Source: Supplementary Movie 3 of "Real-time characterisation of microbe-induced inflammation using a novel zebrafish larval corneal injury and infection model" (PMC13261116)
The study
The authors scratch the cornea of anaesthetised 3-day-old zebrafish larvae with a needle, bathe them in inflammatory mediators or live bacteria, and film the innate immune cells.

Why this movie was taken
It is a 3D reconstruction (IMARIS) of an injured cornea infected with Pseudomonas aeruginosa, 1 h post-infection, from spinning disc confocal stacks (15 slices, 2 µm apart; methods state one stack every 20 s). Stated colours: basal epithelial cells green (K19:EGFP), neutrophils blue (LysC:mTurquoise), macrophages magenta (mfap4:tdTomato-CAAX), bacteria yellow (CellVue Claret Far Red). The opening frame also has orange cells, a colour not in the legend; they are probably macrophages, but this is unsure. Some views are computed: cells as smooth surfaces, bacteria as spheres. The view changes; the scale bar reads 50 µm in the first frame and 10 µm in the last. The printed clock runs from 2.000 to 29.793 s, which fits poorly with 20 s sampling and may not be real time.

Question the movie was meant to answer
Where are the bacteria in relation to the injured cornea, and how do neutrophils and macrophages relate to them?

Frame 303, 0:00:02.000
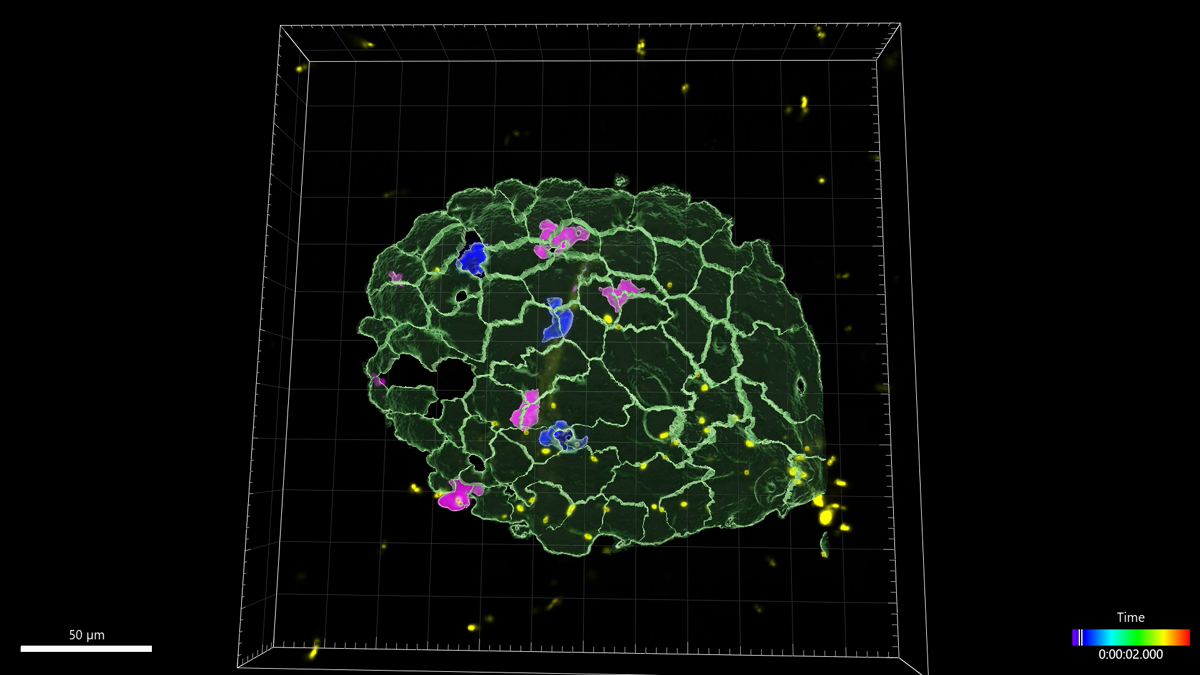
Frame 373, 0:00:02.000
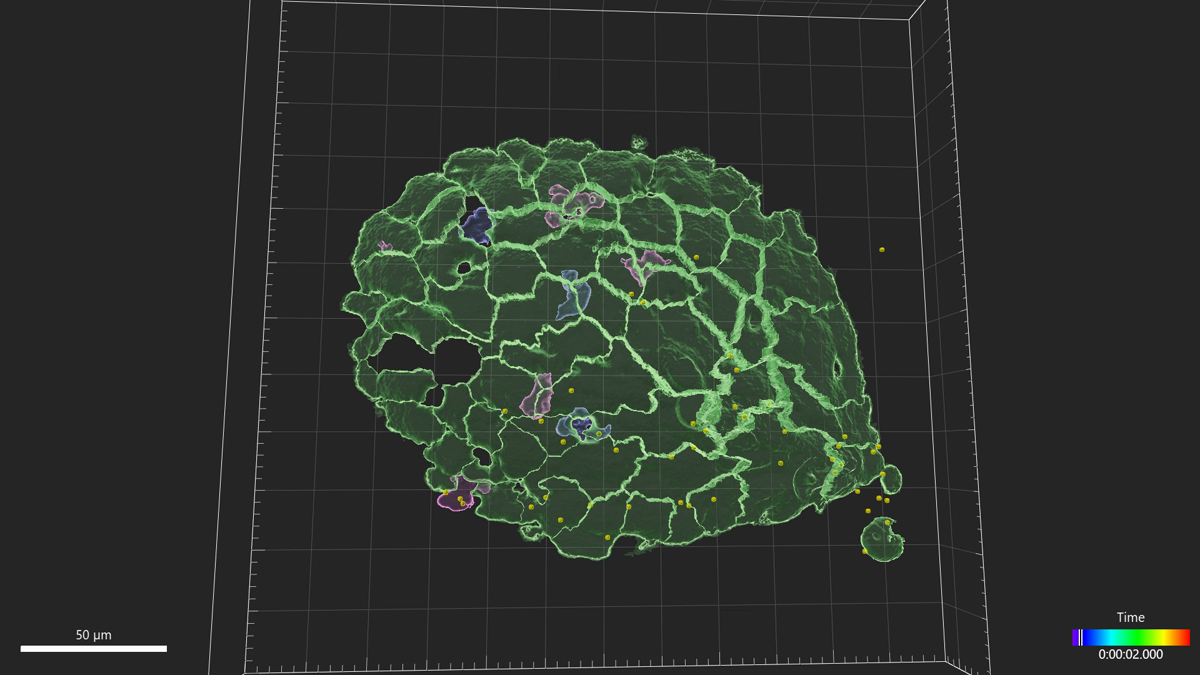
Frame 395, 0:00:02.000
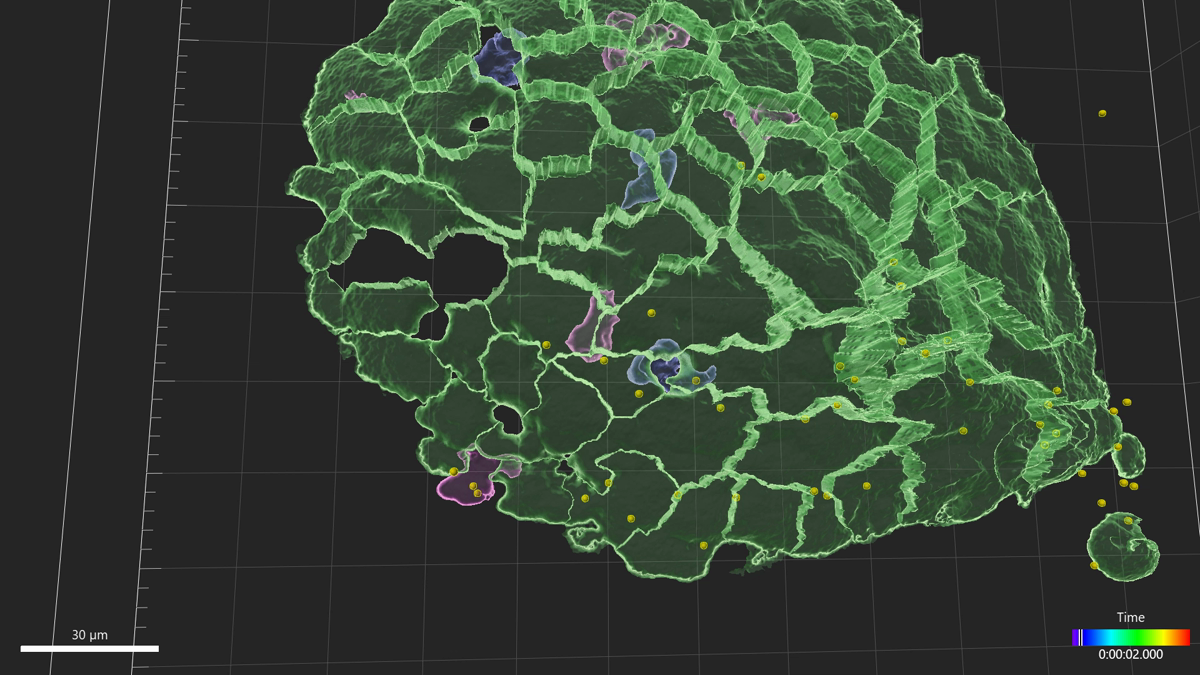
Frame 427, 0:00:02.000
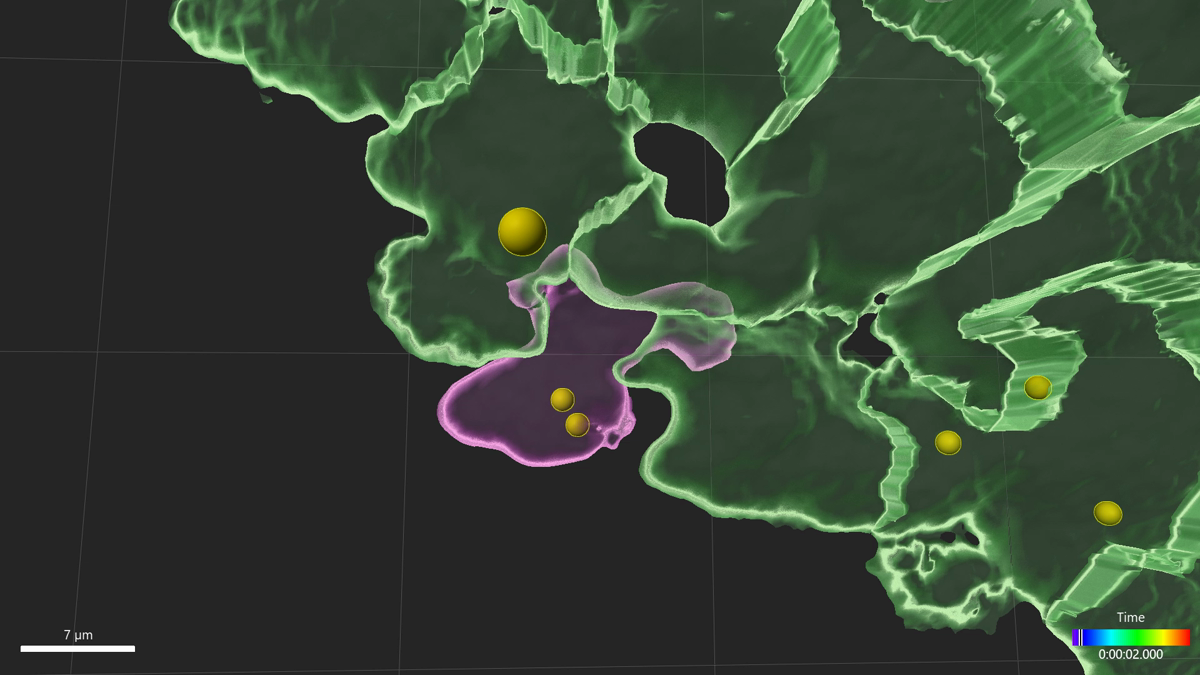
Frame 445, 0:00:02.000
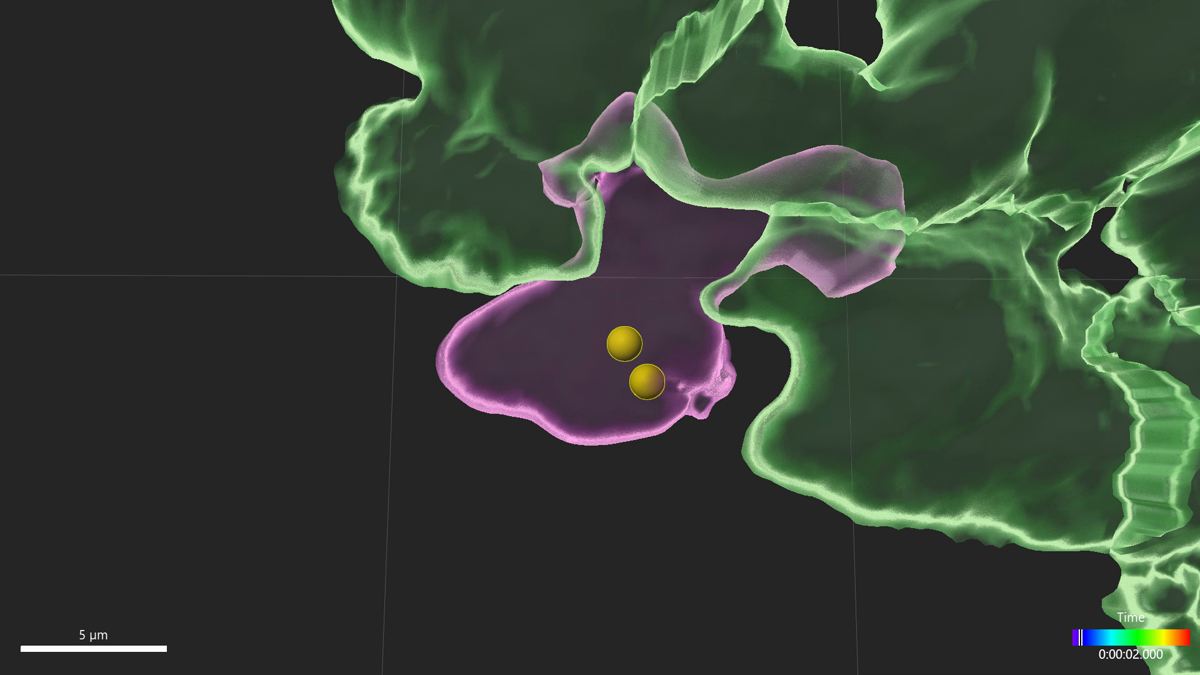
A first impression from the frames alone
Densest bacteria gather around rounded K19 pieces at the sheet corner, with no phagocyte among them. Seen: throughout the 2.000 moment the densest bacteria sit at and just beyond one corner. From about frame 320 two rounded K19 pieces are uncovered there, the larger about 13 µm across and separate from the sheet, with bacteria at their edges. All rendered neutrophils and macrophages lie elsewhere, mostly tens of micrometres away. Known: Pseudomonas prefers injured over intact cells in airway epithelium (PMC10062669). Guess: dislodged or dying basal cells act as adhesive islands, and phagocytes have not yet reached them or are not drawn there. A fold at the eye margin that traps bacteria, or a cell cut by the imaging boundary, would give the same picture.

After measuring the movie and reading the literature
Bacteria pile up beside loose wound-edge cells
In one infected fish eye at one moment, bacteria were thickest at one corner of the healing cell layer and far from the drawn immune cells, but the two loose round cell pieces there touch no more bacteria than chance and a similar rounded body forms in an uninfected wound.

The tests that would decide this claim cannot be run on the movie: a dead-cell dye, inert beads, raw sections and more larvae. Those that could be run do not support bacteria gathering on the rounded pieces. The larger piece meets 2 of 11 corner spots and the smaller 1 of 11, within chance for discs placed beside the cluster (P=0.14-0.24). With three contacts in projection the test is weak. The largest clumps lie between the larger piece and the sheet.

What is seen, in one larva at one moment, is a dense bacterial corner: 38% of bacterial signal, with none of its spots nearer than 84 um in projection to a rendered phagocyte, while other spots have a median of 37 um. It is visible before any surface is drawn. Two rounded K19 pieces are there, one 14 um across and detached, one touching the sheet. They seem to arrive near frame 320 only because the display uncovers them at a frozen clock. The dome is flush with the box face, so a cell separated by the end of the stack or the threshold remains possible.

Sterile injury alone can make such a body: in Movie 2 one of 18-19 um hangs by a stalk from the tip of the closure ridge. The other sterile larva, in Movie 4, shows none clearly, so this is 1 of 2.

Bacteria over the sheet lie near folded K19 surface more than random points do (37 spots, none of 3000 random sets as high), weakly so without the corner (24 spots, P=0.036). This agrees with the authors' electron micrograph of bacteria in crevices of the injured cornea. I infer that bacteria lodge in folded wound tissue where loose cells also collect. Trapping itself is untested.

Why phagocytes are absent is unresolved. Fig. 4 shows their numbers rising between 1 and 2 h in infected corneas, which fits late arrival. Movie 4 does not help: phagocytes are within 15 um of nearly all of that cornea, and the bacterial peak was closer than a typical point in only 2 of 9 frames. I withdrew that argument.

In the parts read, the source paper describes bacterial distribution generally but not this corner or these pieces. The nearest known work shows P. aeruginosa aggregating on extruded dead cells in culture (PMC5158079); a scratch study found no accumulation at wounds healed for an hour (PMC4816407). What is left as new is one suggestive picture in a living cornea, so interest is low.

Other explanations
1. Dislodged or dying basal cells are the adhesive site (first reader), about 15%. For: P. aeruginosa binds extruded apoptotic and necrotic cells in culture (PMC5158079) and some stays at scratch wounds (PMC4816407). Against: contact with both pieces is within chance (3 contacts), largest clumps are not on the pieces, no death marker, and PMC4816407 saw no accumulation at wounds healed 1 h before exposure. 
2. Pieces are cells cut off by the intensity threshold or the end of the stack, about 25%. For: threshold-made surfaces, dome flush with the box face. Against: the larger piece is rounded and off the lateral box wall; Movie 2 shows a real body of like form in a projection. Can coexist with the best explanation; does not explain the bacteria. 
3. Phagocytes not yet there versus not drawn: cannot be separated. Fig. 4B,C: mean neutrophils in infected corneas rise from roughly 8 at 1 h to 26 at 2 h, macrophages from roughly 14 to 27 (read by eye), which fits 'not yet'. My Movie 4 measurement went against it as a test: phagocytes lie within 15 um of 89-98% of the cornea, and the bacterial peak is closer to them than the median cornea point in only 2 of 9 frames, so closeness there (2.4-12.6 um) is no evidence of attraction (supersedes). 
4. Unrendered phagocytes or dye clumps at the corner: not excluded; frame 1 shows no blue or orange cell there.

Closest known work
Nearest: PMC5158079, opened (passages). P. aeruginosa aggregates on extruded apoptotic cells (94.3% of aggregates on Annexin V-positive spots) and binds necrotic cells. Same: bacteria near shed-looking epithelial cells. Differs: cultured monolayers, death marker, quantified. Left as new here: only a one-larva corneal picture with the link untested. 
PMC4816407, opened (passages): bacteria swarm to fresh scratch wounds in minutes and some stay on dead and live cells; none accumulate at wounds healed 1 h. Differs: airway cells in culture. 
PMC11825101, opened (passages): wounded zebrafish embryos bathed in P. aeruginosa; aggregates in macrophages and other cells; infection seemed to delay macrophage recruitment at 1.5 hpi. Differs: tail wound, no rounded-cell claim in what I read. 
PMC10062669, opened (passages): review, preference for injured airway epithelium. 
PMC13215487, opened (passages): adhesion to injured mouse cornea with Lyz2+ cells mapped in Imaris. 
PMC4223071, opened (passages): cell-associated aggregates within 60 min in culture.

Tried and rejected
Appearance of the pieces as an event: a display reveal at a frozen clock. Attachment to either piece: within chance for both. Phagocyte closeness in Movie 4 as evidence that phagocytes come to bacteria: withdrawn after the comparison with random cornea points, 2 of 9 closer (frame 371 had no yellow within the cornea mask). The cornea mask in frame 861 is small (9701 um2), so that frame is weak. A rounded K19 body in the Movie 4 sterile larva: none clear by eye. Following the corner through frames 685-799: camera turns and sheet is hidden. First Movie 2 measurement had a wrong scale bar, replaced by 335 px = 100 um, where frame 40 picked the sheet instead of the body. Automatic separation of the smaller piece failed, so its position and size in a check are set by eye. Tests that cannot be run: death marker, beads, raw orthogonal sections, other infected larvae at the same stage.

